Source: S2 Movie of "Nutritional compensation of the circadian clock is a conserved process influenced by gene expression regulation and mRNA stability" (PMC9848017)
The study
The authors screen knockout strains of the filamentous fungus Neurospora crassa for genes that affect how circadian period length responds to nutrient levels, using luciferase recordings of cultures growing along race tubes (long tubes of solid agar medium).

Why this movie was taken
It shows one example race tube of a knockout lacking cpsf6, a gene related to a mammalian mRNA cleavage and polyadenylation factor. The medium has high amino acid (0.17% arginine) and no glucose. Grey-scale brightness is bioluminescence from a luciferase reporter of transcription from the frq clock box. Cultures were kept in constant light at 25°C, then moved to constant darkness (DD); a camera collected light for 10 to 15 min every hour. The same tube image appears twice. A: whole-tube quantification, yellow plot. B: only the region in the blue box, the old tissue around the point of inoculation, blue plot. Plots show background-corrected luminescence against hours in DD and build up as the movie runs. No scale bar.

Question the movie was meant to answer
How does luminescence change over time in this mutant, and how do measurements from the whole tube and from the old tissue region compare?

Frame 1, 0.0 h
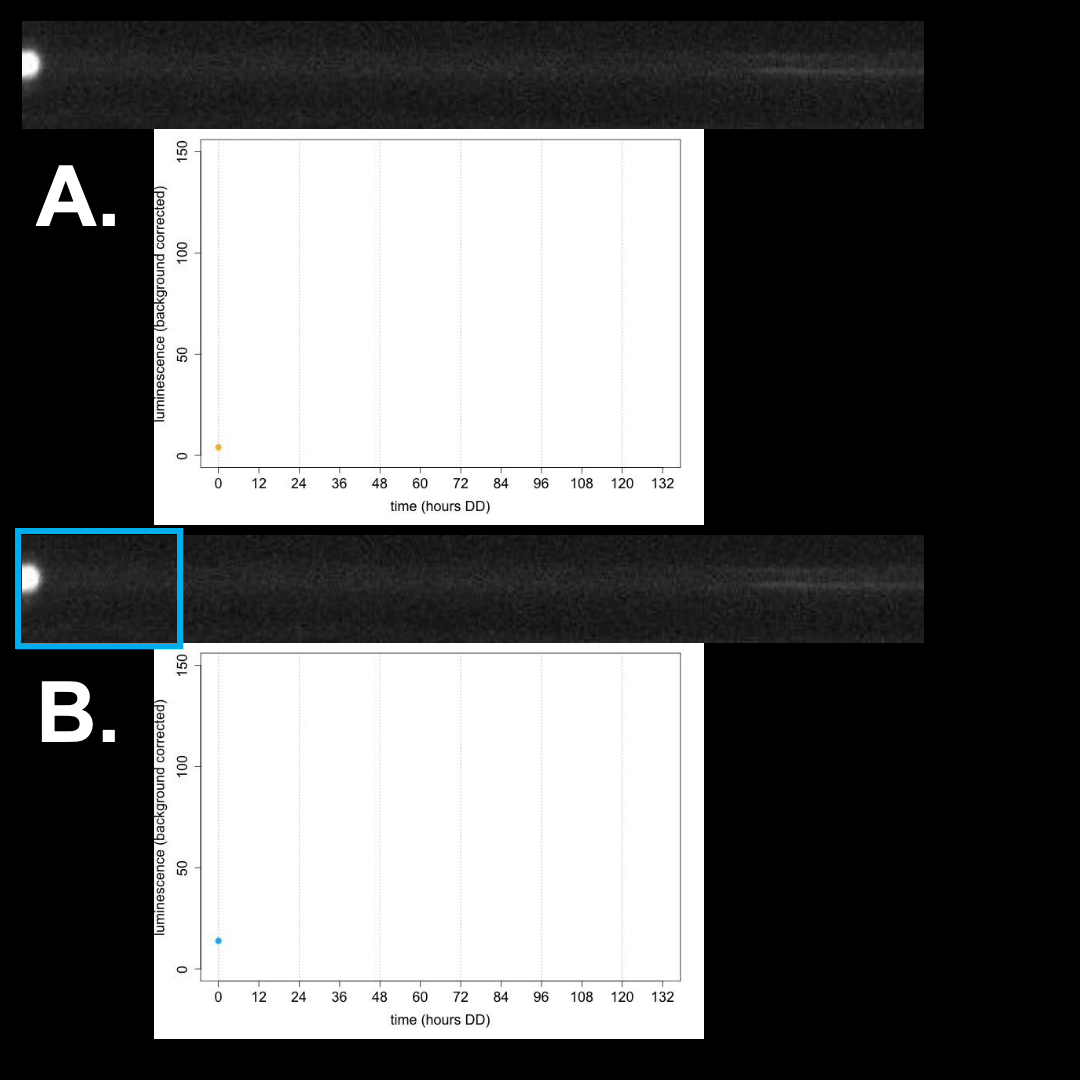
The organism is a *Neurospora* mycelium: branching hyphae that extend at their tips over the agar, leaving progressively older tissue behind the front. Its clock is a negative feedback loop. The White Collar Complex (WC-1/WC-2) binds the clock box of the *frq* promoter and drives transcription; FRQ protein, with FRH and casein kinase 1, then inhibits the complex until phosphorylation inactivates FRQ and the cycle restarts, about every 22 h in wild type. Luciferase driven from this box therefore reports White Collar activity, though total light also scales with living biomass. Light keeps *frq* expression and FRQ high, so transfer to darkness sets the hyphae to a common phase near subjective dusk. The experiment asks how this loop runs without *cpsf6*, which probably affects 3′-end processing of some clock or metabolic transcripts, on arginine without glucose.

At 0 h in darkness, the fungus is a compact young colony, with strong reporter light confined to the inoculation point and no detectable mycelium along the rest of the tube. The old-tissue value (about 14) exceeds the whole-tube value (about 4), probably because the whole-tube signal is averaged over mostly uncolonised agar. One time point cannot yet show rhythmicity.

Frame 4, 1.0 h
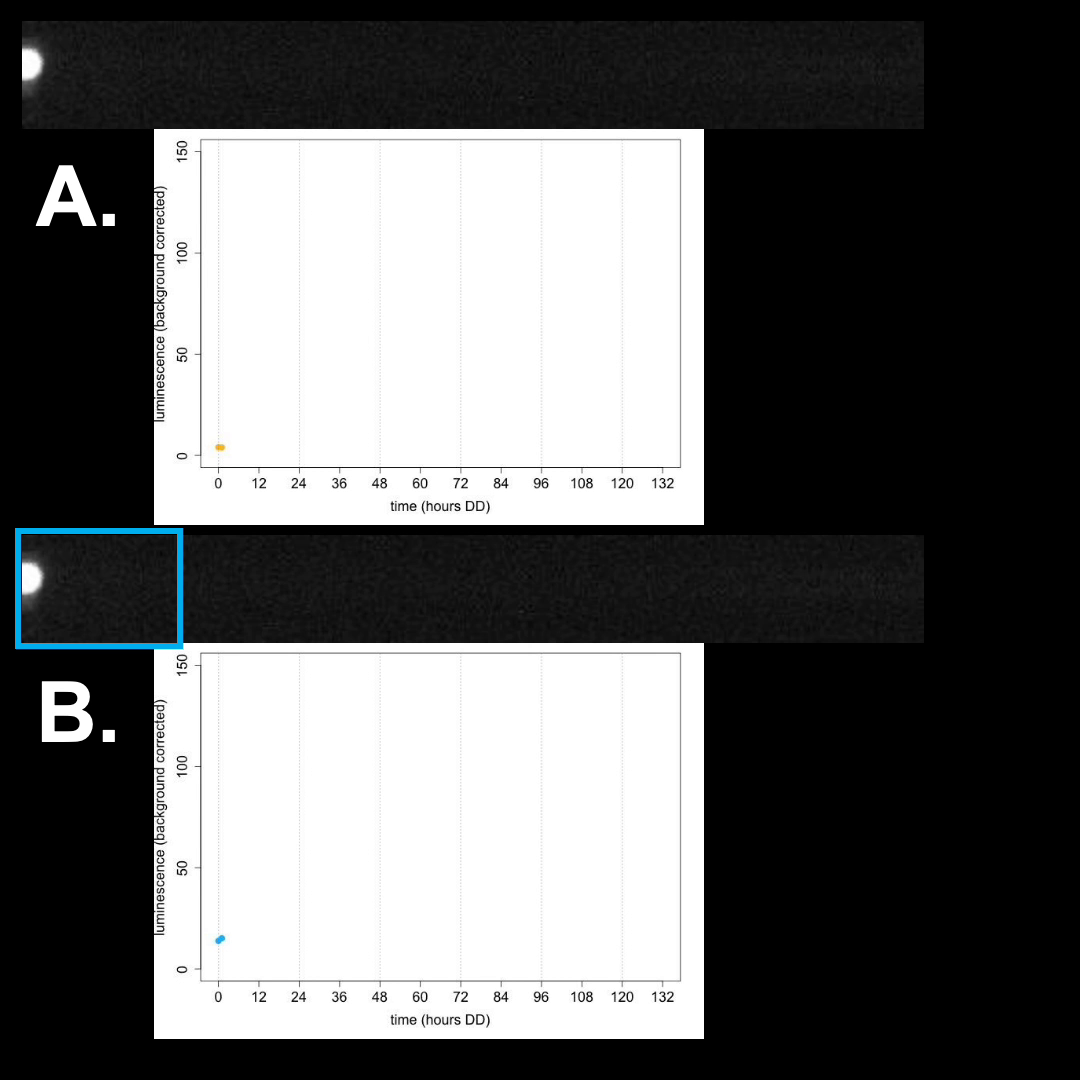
The colony's clock-box output is nearly steady through its first hour of darkness. Light is still confined to the inoculum, the old-tissue value edges from about 14 to 15, and the whole-tube value stays near 4. Such a small rise between two points could be noise, slight growth or luciferase still being made, so it is not yet a clock phase.

In wild type, *frq* transcription falls soon after lights-off, as light-activated White Collar complexes are lost and the abundant FRQ inhibits those that remain. Luciferase already made, and any mRNA still being translated, would probably hide such a fall for a while, so steady light does not show that the mutant's promoter is still active.

The faint glow at the far end of the tube at 0 h has faded, consistent with afterglow or stray light from the transfer rather than hyphae, which supports reading that agar as uncolonised.

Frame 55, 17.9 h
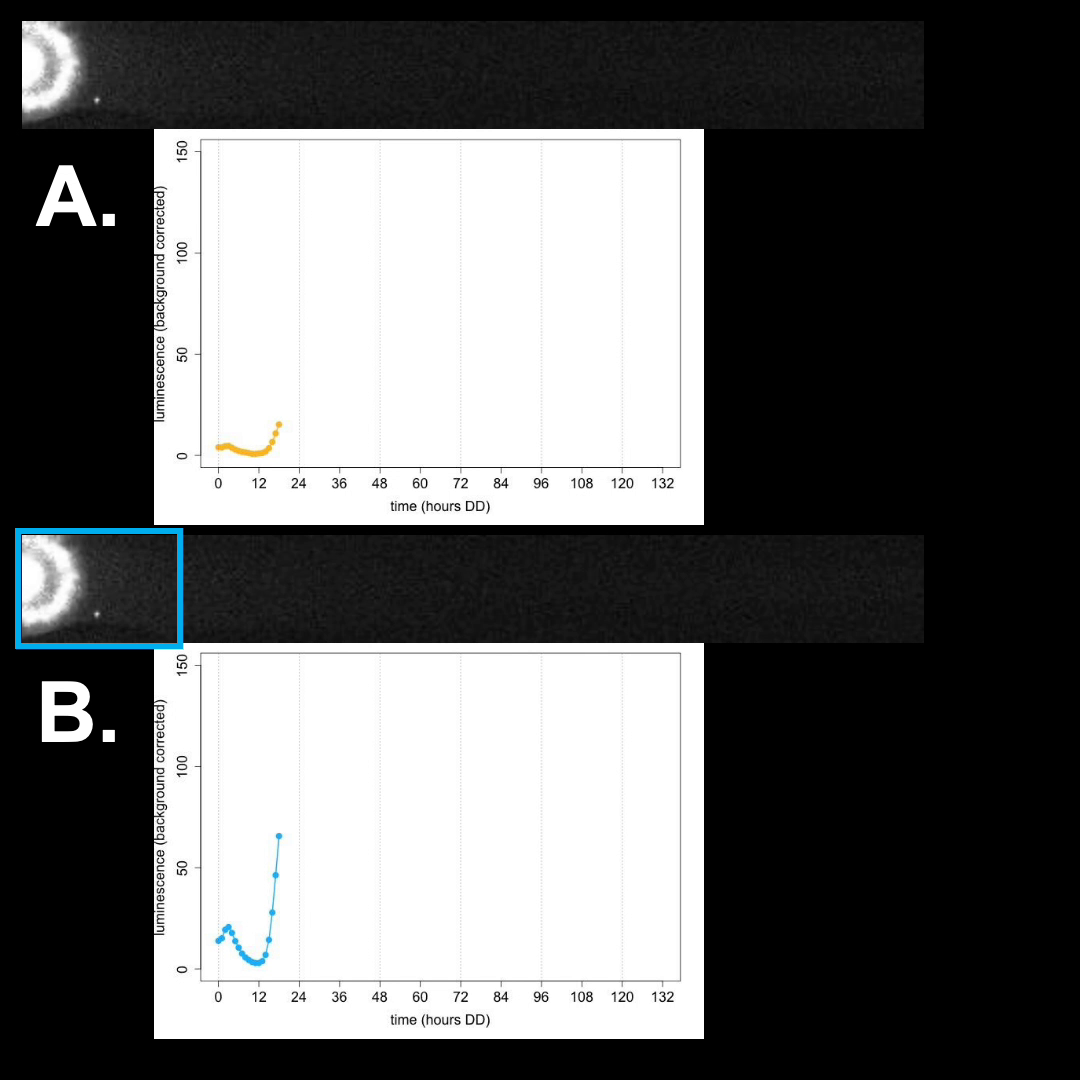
The mutant's clock loop seems to have gone from repression to renewed activation. The early rise was real: old-tissue light climbed to about 20 at 3 h, probably from luciferase still being made, then fell to about 3 by 11-12 h. That fits FRQ inhibiting the White Collar Complex while existing reporter mRNA and luciferase decayed. The signal then climbed more than 20-fold to about 66 by 18 h, as expected if FRQ had become phosphorylated and inactive, releasing the complex.

Growth adds to this surge: the returning glow includes a ring well outside the original inoculum, so hyphae probably advanced while dim. But the inoculum also rebrightened, so new biomass alone cannot explain the rise. The dimmer band between centre and outer ring may reflect differences in hyphal density, age or promoter activity.

The whole-tube trace turns at the same times but reaches only about 15, diluted by dark agar. One trough cannot give a period.

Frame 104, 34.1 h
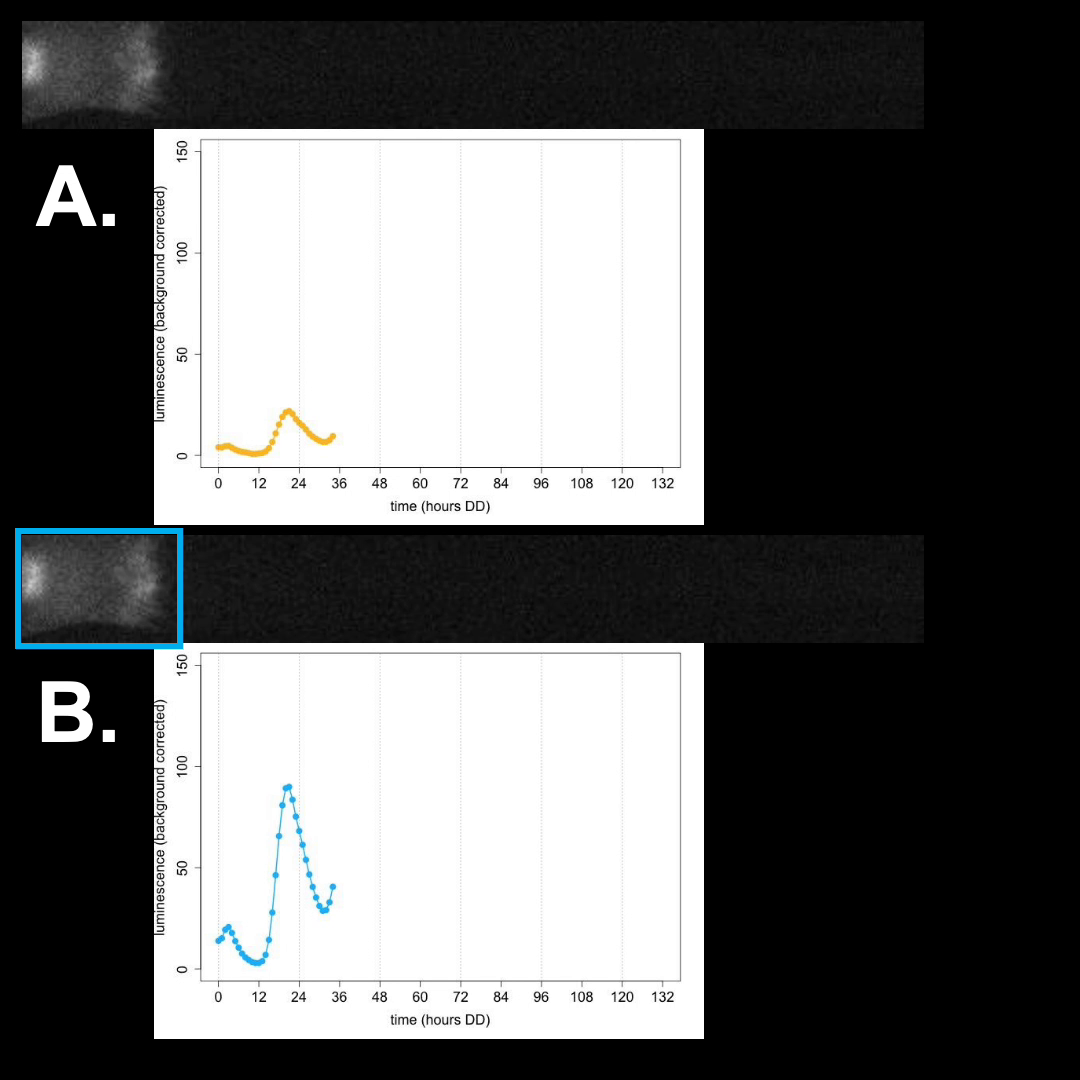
The mutant's loop has completed a cycle in darkness and is starting another. Old-tissue light peaked near 90 at 20-21 h, fell to about 28 by 31-32 h, then turned up to about 40. The fall fits newly made FRQ inhibiting the White Collar Complex, its pace also limited by decay of reporter mRNA and luciferase; the upturn suggests that inhibition is lifting again. The troughs lie roughly 20 h apart, only a provisional period because the first followed lights-off.

The inoculum and the advancing margin dimmed together while the colony was still growing, then both rebrightened, so a shared clock phase explains this better than growth or nutrient loss. The shallower second trough probably reflects more biomass, leftover luciferase or incomplete repression.

The whole-tube trace keeps the same timing (peak about 22, trough about 7), as expected while nearly all glowing hyphae remain inside the box. The "old" region therefore still includes the young growing front.

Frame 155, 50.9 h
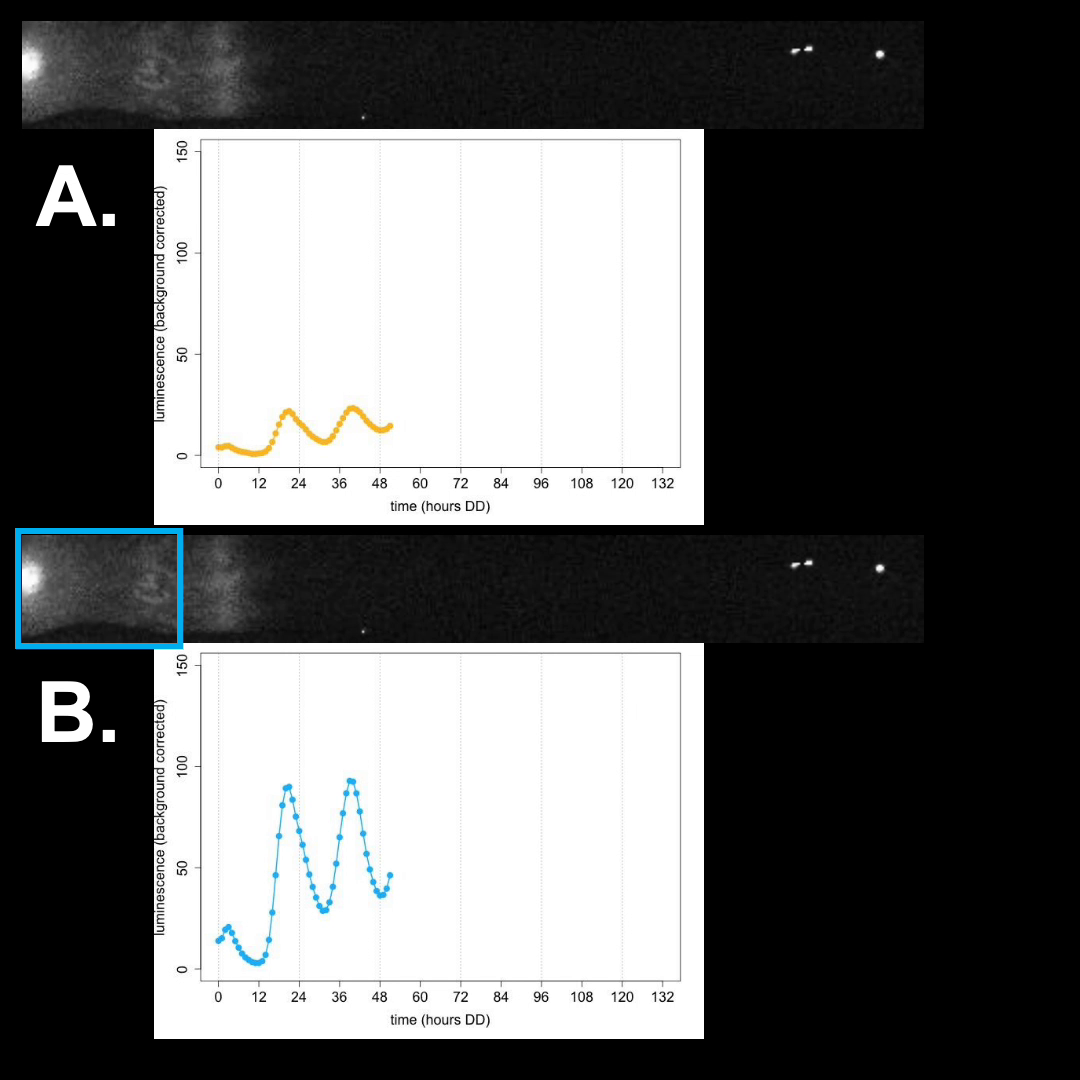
The mutant's clock has completed another repression and release cycle, so the rhythm is sustaining itself in darkness. Old-tissue light peaked near 93 at 39-40 h, fell to about 36 by 48-49 h, and is climbing again. Successive peaks lie about 19 h apart and the latest troughs about 17 h apart, provisionally shorter than wild type's usual 22 h, though no control is shown on this medium.

At the front, the activation phase also left structure: from about 36 h the margin resolved into a bright, jagged band of branching strands, brightest near 38-40 h, which stayed as faint clumps near the box edge while the front grew past. Dense or aerial hyphae could do this, but promoter activity and density cannot be separated here.

The mycelium no longer cycles quite in unison, which qualifies my earlier "shared phase". The inoculum dims first after the peak while the front stays bright, and by 50.9 h it has rebrightened strongly while the outer band is still dim. Probably older hyphae run ahead, through nutrient state or local period, although fresh growth could also prolong light at the front.

The front has been growing out of the box since about 40 h, exaggerating the old-tissue decline. The whole tube also falls (about 23 to 12), so repression is real, but mixed phases probably shallow its trough.

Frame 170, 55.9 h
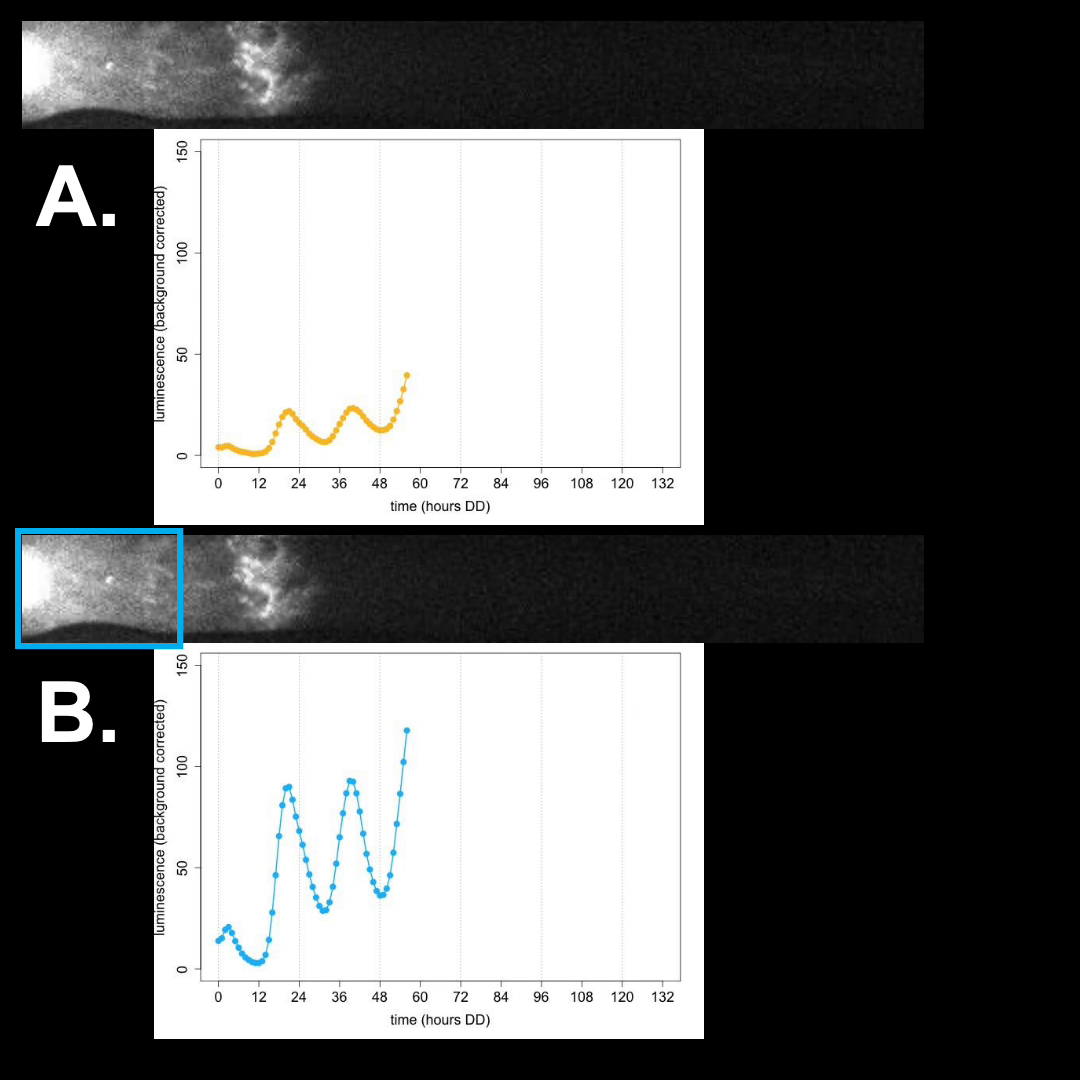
The mutant's loop is in its third strong activation phase, with White Collar activity probably rising across the whole colony. Old-tissue light climbs from about 46 to 118, passing both earlier peaks (about 90 and 93) without turning. The growing front lies outside the box, so colony spread cannot explain this rise. Thickening hyphae, or more transcription or luciferase per hypha, probably add to the clock's upswing.

The outer hyphae follow the inoculum: they stay dim until about 53 h, then brighten steeply. This fits the earlier idea that younger tissue runs a few hours later. The front also advances, and just behind it a second band resolves into bright, twisted strands, about one cycle after the band of 36-40 h. These may be dense hyphal bundles or aerial hyphae preparing to form conidia, which wild type makes once per cycle, but spores cannot be identified here.

The whole tube rises in parallel, from about 15 to 40. Judged by the nearly constant ratio of the two traces while all hyphae lay inside the box, roughly a third of its light now comes from outside, so it increasingly mixes tissue ages.

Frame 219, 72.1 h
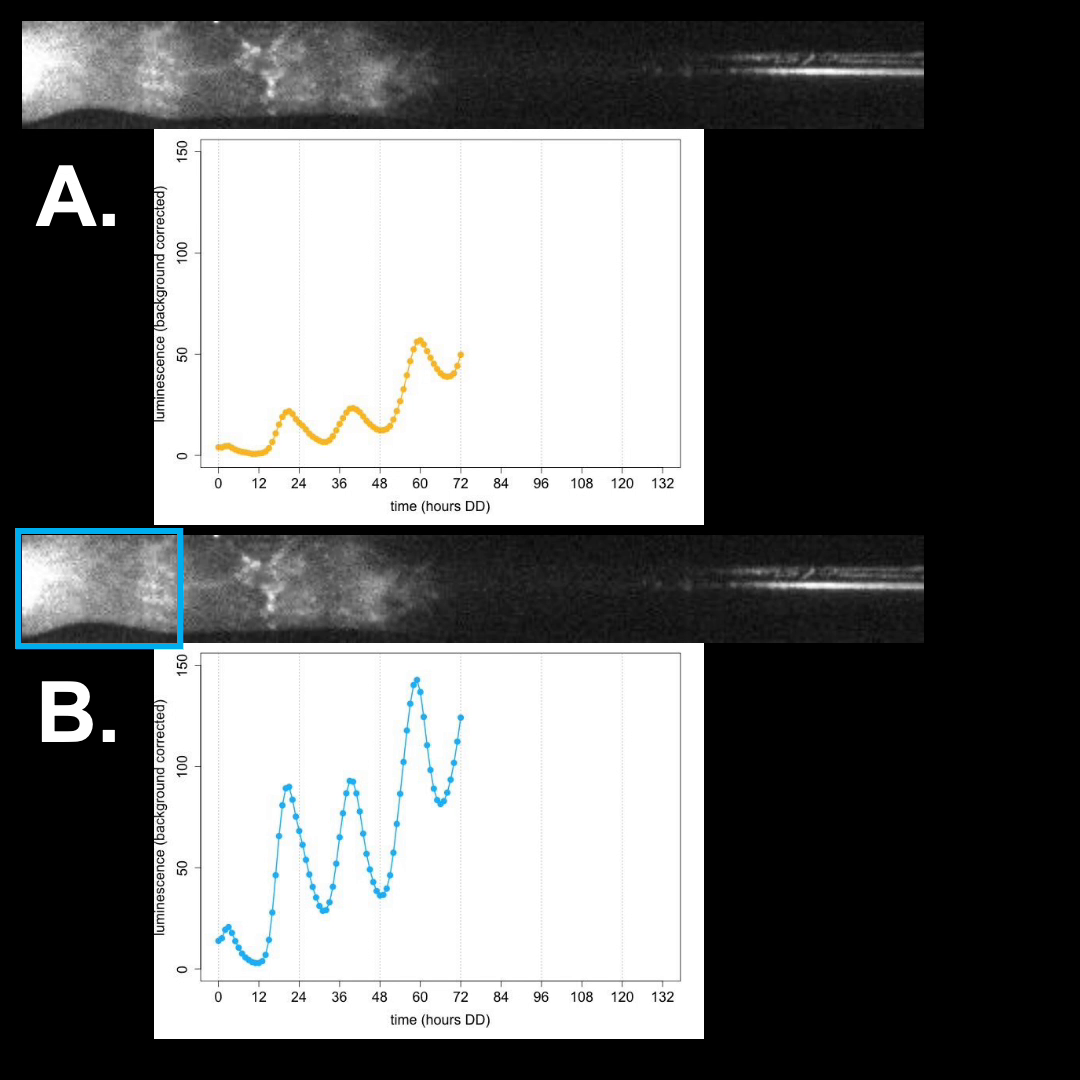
The mutant's loop completes its third repression phase and starts a fourth activation. Old-tissue light peaks near 143 at 59 h, falls to about 82 at 66-67 h, then climbs to about 124. Peaks remain about 19 h apart, which strengthens the short-period reading. The fall is about as large as before, but from a higher baseline, so relative amplitude has dropped. More biomass, persistent luciferase or hyphae drifting out of phase could each do this.

The phase gradient is now clear: the young band behind the front stays bright until about 66 h while the inoculum is dim, then fades as the inoculum rebrightens. Probably younger hyphae repress the promoter several hours later. The twisted strands stay put as the front grows past, so they are fixed structures, though still not identifiable as conidia.

This late tissue helps explain why the whole tube bottoms about 2 h later (57 to 39) before rising to 50. Straight streaks in the uncolonised far end appear abruptly at 72 h, too fast and too far from the front for hyphae, so they are probably stray light. The whole-tube rise is smooth through them. Light resets this clock in wild type, so a small phase effect cannot be excluded.

